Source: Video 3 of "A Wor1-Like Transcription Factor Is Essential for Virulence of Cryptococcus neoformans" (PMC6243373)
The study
The authors delete RCV1, a gene for a predicted Gti1/Pac2-family transcription factor, in the pathogenic yeast Cryptococcus neoformans (strain H99), and compare the wild type, the deletion mutant (rcv1Δ) and a reconstituted strain with the gene put back (rcv1 + RCV1).

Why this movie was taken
Videos 1 to 3 follow cell division in these strains. The file has no caption or strain label; from the order the paper uses for its strains, this is probably the reconstituted strain, but that is not certain. Cells were seeded at about 1,000 per well in a 96-well plate, in 100 µL of CO2-independent medium (a capsule-inducing medium), and kept at 37 °C. Single panel, bright field, 10X objective, no stain or fluorescent marker. The methods give one picture every 30 min over 48 h; the number of distinct video frames does not match this exactly, so the time per frame is unsure. No printed clock or scale bar is visible in the two frames checked.

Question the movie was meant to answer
How do the cells of this strain divide and become arranged over time, and what happens between mother and daughter cells?

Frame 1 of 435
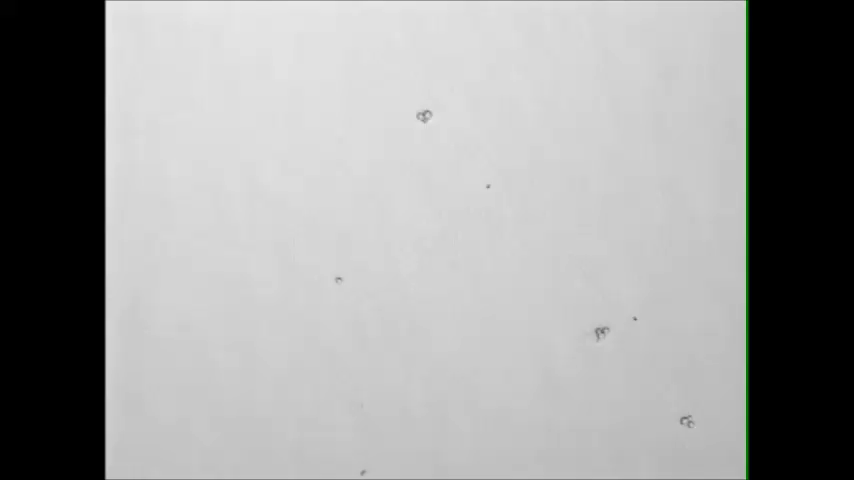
Cryptococcus neoformans grows here as a budding yeast. A round mother cell pushes out a daughter through a narrow neck, the two build a septum between them, and part of that wall must then be opened so the daughter can leave. In other yeasts chitinases and glucanases do this; in C. neoformans chitinases are reported to be dispensable for vegetative growth (PMC7483551), so the enzymes at work are less certain. Outside the wall lies a polysaccharide capsule, mostly glucuronoxylomannan, which this medium at 37 °C is known to enlarge. It is nearly as clear as the medium, so unstained bright field shows mainly the refractile cell bodies, and a gap between neighbours could later be the only hint of capsule.

Rcv1 belongs to the Gti1/Pac2 family, whose members in other fungi (Wor1, Ryp1) control morphological switching. The movie tests whether this strain, probably the one with RCV1 restored, buds and releases daughters normally or keeps them attached.

The population is at its sparse starting point: three tight groups of roughly two to four round cells lie far apart, with a few tiny isolated specks that may be small cells or debris. Within each group the bodies touch and differ somewhat in size, as expected for mothers with buds or recent daughters. One frame cannot tell whether they are still joined by a neck, held by capsule, or simply settled together, and no division has yet been seen.

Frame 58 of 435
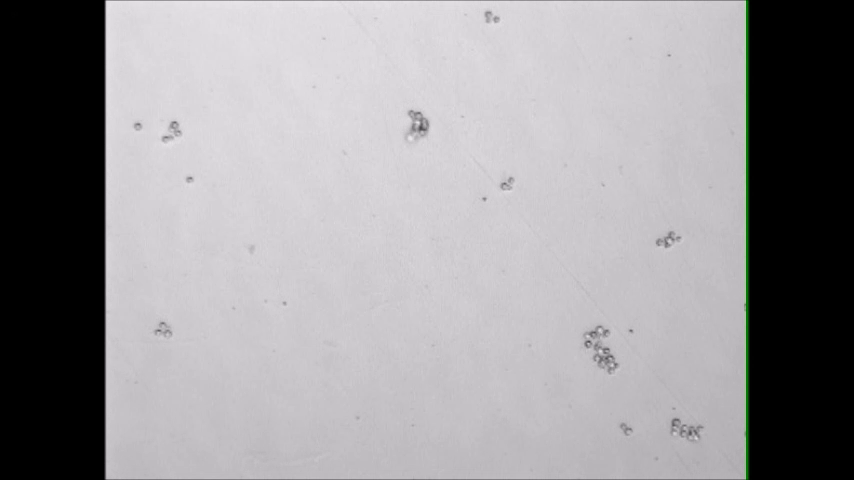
The cells are budding, and most daughters stay beside their mothers, so the founders become small colonies. The middle group rises gradually from about four bodies to roughly a dozen or more, nearly two rounds of doubling, and the other two also enlarge. The cells remain round and separately outlined, with no filaments. In the middle colony they have loosened into a bent cluster with two lobes. Daughters probably separate but are held nearby by capsule, although necks cannot be resolved here. The upper colony turns and has some bodies out of focus, so it is also stacking upward.

Attachment is already loose. About two-thirds of the way through the interval, a mother with a small daughter swings out from the upper colony and in the next picture lies apart as a three-cell group, which then moves away while the colony is left smaller.

Such singles, pairs and groups all travel the same way, from left to right, by roughly four to eight cell diameters per picture. Cryptococcus yeasts are not motile, so a steady current or a sloping floor probably carries them. One of the initial specks is such a traveller and becomes a pair on the way. Several enter from outside the view, and a few stop, stay put and bud, founding new colonies. The other two specks neither grow nor bud, so they are probably debris or dormant cells.

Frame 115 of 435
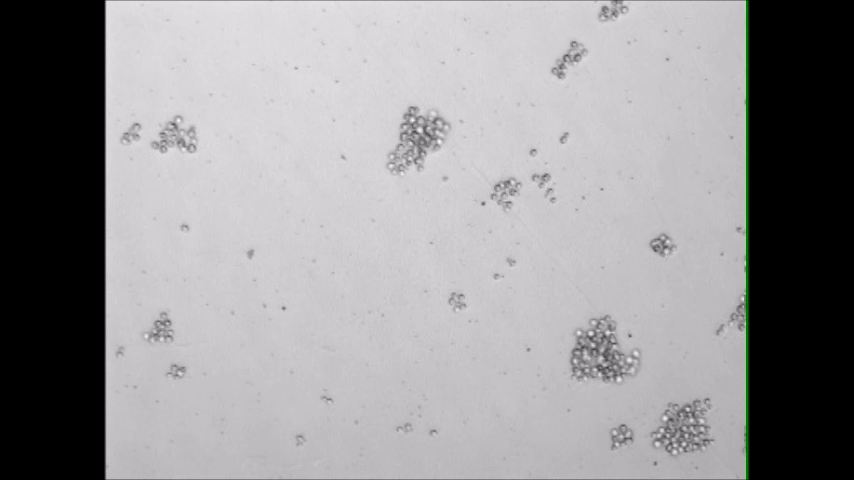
The yeasts are now multiplying exponentially, with new daughters budding mostly into the mother colony. The large colonies grow from about 8–14 visible bodies to several tens, roughly two doublings. A pair that had settled between the two lower colonies becomes three, then four, then about six cells without leaving its place, so this growth is local budding. If the movie spans 48 h, that is about 3 h per doubling, plausible for C. neoformans at 37 °C.

The middle colony's two lobes fill into one broad patch, and darker, overlapping bodies suggest stacking in the larger colonies. Smaller groups stay loose and shift their arrangement, with slight gaps between round cells. This favours separated daughters held nearby, perhaps by capsule, over rigid chains joined by necks.

Cells also leave and join colonies. Midway through the interval the small group right of centre loses its right half: about eight cells become five, and a cluster of three or four lies a few cell widths away, then is carried on to the right. A drifting single cell takes the opposite course; it lodges beside the lower-right colony, buds, and is soon part of it. Colonies therefore both shed and collect cells, and many pairs crossing the view still travel steadily rightward from elsewhere in the well.

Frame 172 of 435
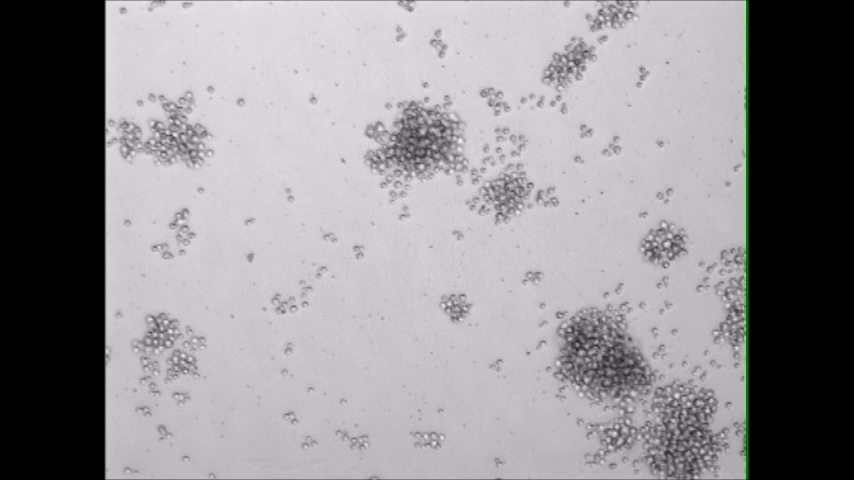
The colonies keep growing at a similar pace, but more cells now lie outside them. The compact group to the right of centre goes from about 8–10 cells to a few dozen, close to two more doublings. The largest colonies darken inside as cells overlap, so they are probably piling upward as well as spreading, and the two at lower right now meet.

The main change is a halo of singles, pairs and small groups, which becomes obvious in the second half of the interval and is densest beside established colonies. Shedding probably supplies much of it, since colonies have already been seen to lose cells, but travellers from outside add to it: unattached cells still move left to right by several cell diameters per picture. A three-cell group shows this beside the small central cluster. It comes in from the left, passes under the cluster without sticking, and settles beyond it. The bud neck and its opening remain unresolved.

Settled cells found new colonies: one near the centre becomes about four in place. Contact with a colony thus does not always hold a cell, so retention is probably loose, through capsule contact or crowding, rather than failed separation.

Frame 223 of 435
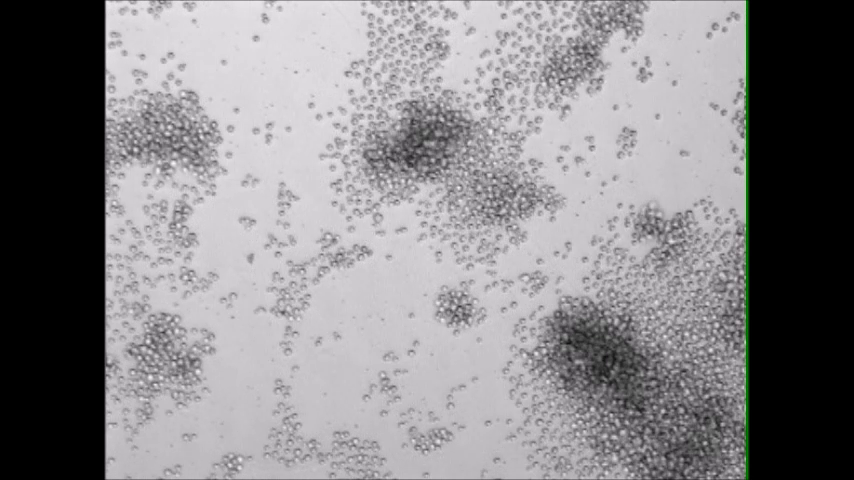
The yeasts now spread as separate cells as much as they build colonies. Cells fill the gaps around the dense piles with a single layer of round bodies, first beside the colony at the right edge, then above the upper colony and along the left side. By the end this layer joins the right-hand colonies, while the large piles stay in place and darken as more cells overlap.

Within the layer the cells sit at fairly even distances, often with a clear gap. Daughters there have evidently come free of their mothers, and the spacing probably reflects capsule: its hydrated, negatively charged polysaccharide would hold bodies apart, although it is not seen directly. Capsule may thus act as spacer more than the glue I suggested earlier.

The layer probably combines local budding, shed daughters and passing cells that lodge. Unattached cells still tend to move from left to right, and the layer gathers on the upstream side of the upper colony, while the ground just downstream of the left colony stays almost bare behind a sharp edge. The piles thus seem to catch or shield moving cells.

Late on, the compact group right of centre abruptly opens into irregular lobes, as expected if its cells are only loosely held. The small central cluster expands much less.

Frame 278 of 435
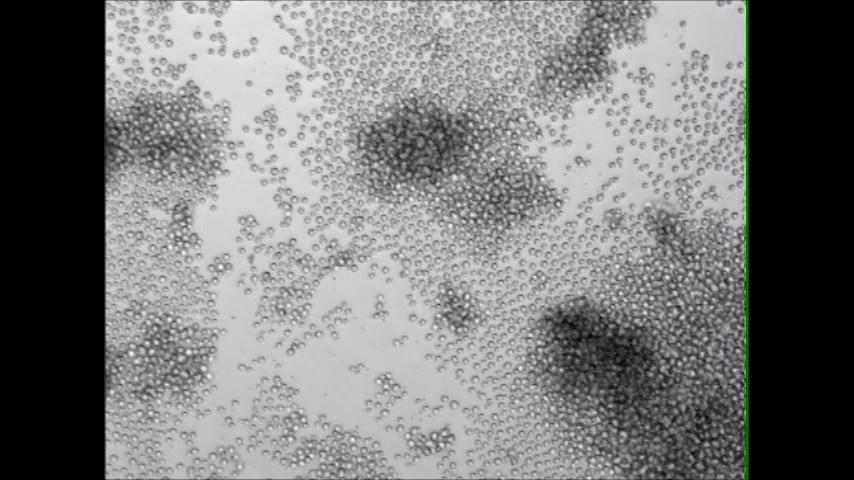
The yeasts now spill into a nearly continuous sheet of separate round cells that links most colonies, while the large piles darken but barely widen. Covered ground rises from about two-thirds to nearly nine-tenths. Between the upper colony and the lower-right pile, scattered singles and pairs increase almost threefold and even out into regular spacing; in the layer at upper right the rise is about fourfold. If the movie spans 48 h, this took about 6 h, roughly two doublings at the earlier rate, so local budding could explain most of it, with incoming cells adding the rest. The layer along the left side stops thickening midway, an early sign that a filled patch takes few more cells.

Most cells in the sheet sit alone with clear gaps, few as pairs, so daughters come free rather than forming chains. The persistent spacing strengthens the case for capsule as a spacer. Near the right edge the gaps close, probably through crowding.

The opened compact group folds together again rather than dispersing: its left lobe draws in against the rest and some of its cells rise out of focus, leaving a small clump where it had been. Cells in it evidently slide over one another easily. Sharp-edged bare patches remain, often on the right side of colonies. That is downstream of the left-to-right drift, so piles probably block cells that would otherwise settle there.

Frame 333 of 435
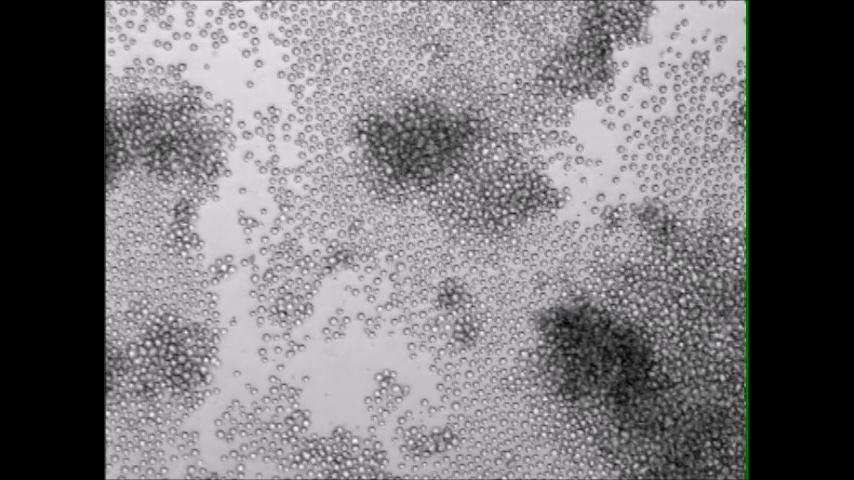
Growth of the sheet nearly stops. The layer at upper right, which had just multiplied several-fold, gains only about a tenth in cell number; the layer left of the lower-right pile gains about a fifth, and the left-hand layer about a tenth. Nearly two doublings would be expected from the earlier pace in an interval of this length. Filled patches settle at a similar density, so crowding at capsule spacing may cap them, but bare ground also fills slowly, which points to depletion as well. Drift out of view and hidden stacking make the cause uncertain.

Cells in the layer settle into more even spacing, still mostly alone with clear gaps, so daughters continue to separate and capsule remains the likely spacer. The bare patch right of the upper colony first clears as its scattered cells shift away to the right, then only partly refills. Budding alone would not empty ground, so passive sliding or currents help arrange the sheet.

The small central cluster parts early into two clumps that stay distinct, again showing loose cohesion. The large piles barely widen, and the upper one gains a sharper upper edge, so their cells are probably rearranging or stacking while some feed the sheet.

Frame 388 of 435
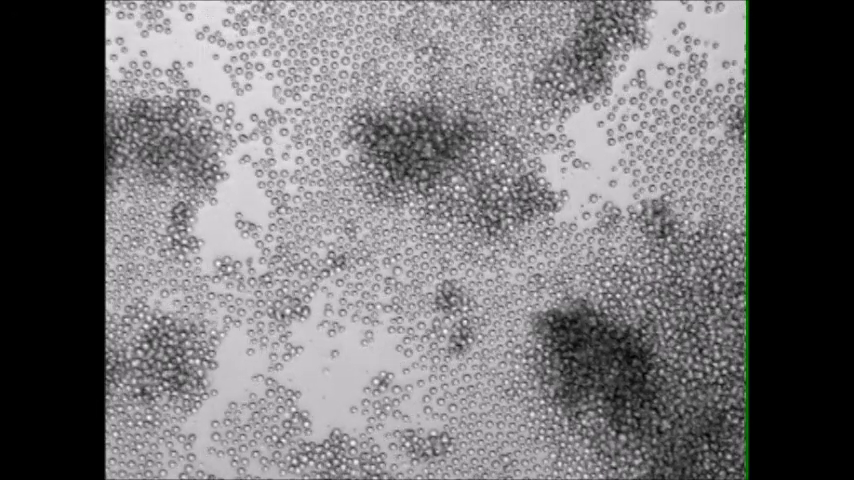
Growth stays close to a plateau, while the yeasts keep rearranging. Covered ground hardly changes, and the upper-right layer gains only about another tenth. A small clump in the bare patch beside the left colony, well placed to show budding, holds at roughly five or six cells throughout. If the movie spans 48 h, this interval is about 6 h, long enough for nearly two doublings at the early pace. The clump could be shedding daughters, but the dark piles also barely widen, so nutrient depletion or crowding has probably slowed the cell cycle, as in other yeast cultures nearing stationary phase.

Between the left and upper colonies, the sheet thickens modestly. Stray cells leave the bare patch, its border sharpens, and cells bridge the channel below it. Passive sliding or drift probably joins residual budding here, since clearing and filling occur side by side.

The sheet's cells remain round, mostly single and evenly spaced, with centres roughly 1.2 body diameters apart, without filaments or chains. Daughters therefore remain free of their mothers even as growth slows, consistent with completed separation and capsule spacing, although necks and capsule are not resolved.

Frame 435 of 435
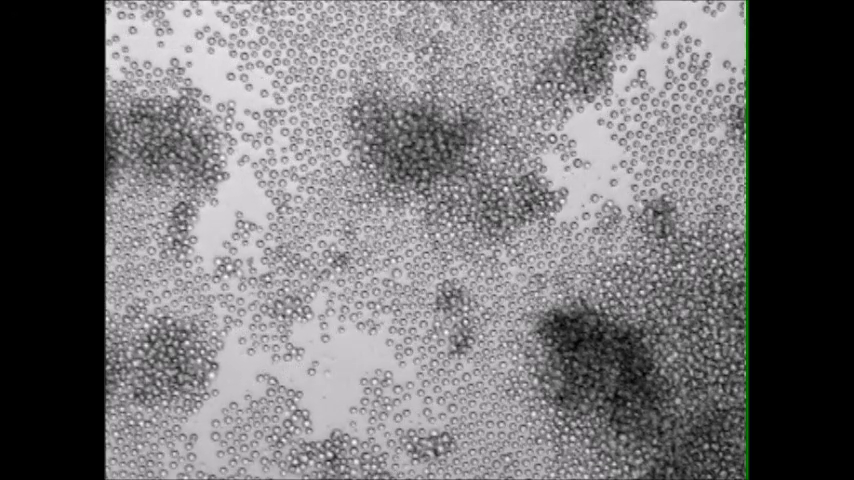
The population ends close to a standstill. If the movie spans 48 h, this interval is about 5 h, enough for more than one doubling at the early pace, yet the clump in the bare patch beside the left colony stays at about five or six cells, the number of cells countable in the sheet does not rise, and covered ground stays near 95%. Much of the bare ground also persists, so the limit is probably nutrients or accumulated waste rather than space alone, though slow budding could continue unseen inside the piles.

Loosely held cells still rearrange. A few single cells move into the lower end of the bare patch and line up as a bridge to the clump, a change by arrival rather than by budding of the clump. A compact clump in the lower bare area opens into separate neighbours, and late on the upper pile's edge softens as its dark core becomes less compact, probably by slumping or restacking.

Over the whole movie, this strain buds as round yeast and mostly frees its daughters. They first crowd beside their mothers, then spread into an evenly spaced layer without chains or filaments. That fits intact cell separation with capsule as a likely spacer, but necks and capsule remain unresolved, and RCV1's role requires comparison with the mutant.

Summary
*Cryptococcus neoformans* grows here by budding: a round mother makes a daughter, a septum forms between them, and opening of that wall normally frees the daughter. The file holds 145 different pictures, each shown for three frames; times below assume 48 h (20 min per picture) and would be half as long again, 72 h in all, at the stated 30 min. At the start, three small groups of round cells lie far apart. By frame 115 (about 13 h) they are colonies of up to several tens of cells, doubling roughly every 3 h, with most daughters staying close. Small groups already break away (frames 36–39, 84–87), and unattached cells are carried steadily from left to right; some lodge, bud and found colonies. From about 13–19 h (frames 115–172), a halo of singles and pairs forms from shed cells and travellers. By frame 223 (about 25 h) evenly spaced single-layer patches have formed and about two-thirds of the ground is covered; by frame 278 (about 31 h) it is nearly nine-tenths. Growth then almost stops: coverage is 93% at frame 333 and 95% at frame 435, and counts in the layers rise only slightly. Loosely held clumps still split, fold and rearrange.

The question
The movie answers this partly. It clearly shows arrangement: round cells first crowd in loose colonies (frame 115), then spread as separate, evenly spaced cells around persistent piles (frames 223–435), without filaments or obvious chains. Groups that break from colonies (frames 36–39, 84–87) or split (frames 278–333) show loose attachment. Daughters therefore mostly come free of their mothers, but at 10X, bud necks, septa and the moment a daughter leaves its mother are not resolved, and cells inside the piles could remain joined. The companion movies, also unlabelled, help: Video 1 likewise spreads into a sheet of spaced cells, whereas Video 2, probably the mutant, builds compact, jagged masses with few singles and covers only about 35% of its field at the end. If that order of strains is right, RCV1 is needed for cells to disperse, and this strain has regained that ability.

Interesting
Cells crowd early but those in the sheet sit apart later (frames 115, 223, 333), while the piles stay packed. Capsule may thicken during induction and act as a spacer. The spacing is clear; the cause is moderately likely. Time-matched India ink or anti-capsule antibody staining, and an acapsular *cap59Δ* strain, would test it.

Free cells travel left to right by several cell diameters per picture (measured through about frame 225), and bare patches persist on the downstream side of colonies (frames 223–435). Since yeasts are not motile, a current or tilted well probably moves them, and the piles shield the ground behind them. I am sure of the direction, fairly sure of the shielding, and unsure what drives it. Rotating the plate and tracking inert beads would help.

Growth nearly stops from about frame 278 while some bare ground remains. In Video 1, which starts sparser, counts still rise by more than a third between frames 387 and 435. Time in the medium alone is therefore unlikely to explain the stop; local crowding, depletion, waste or density signalling, such as through the quorum-sensing peptide Qsp1 (PMC7537855), could. The slowing is fairly certain, apart from hidden budding in piles; its cause is open. Fresh medium, conditioned medium and a *qsp1Δ* strain could separate these.

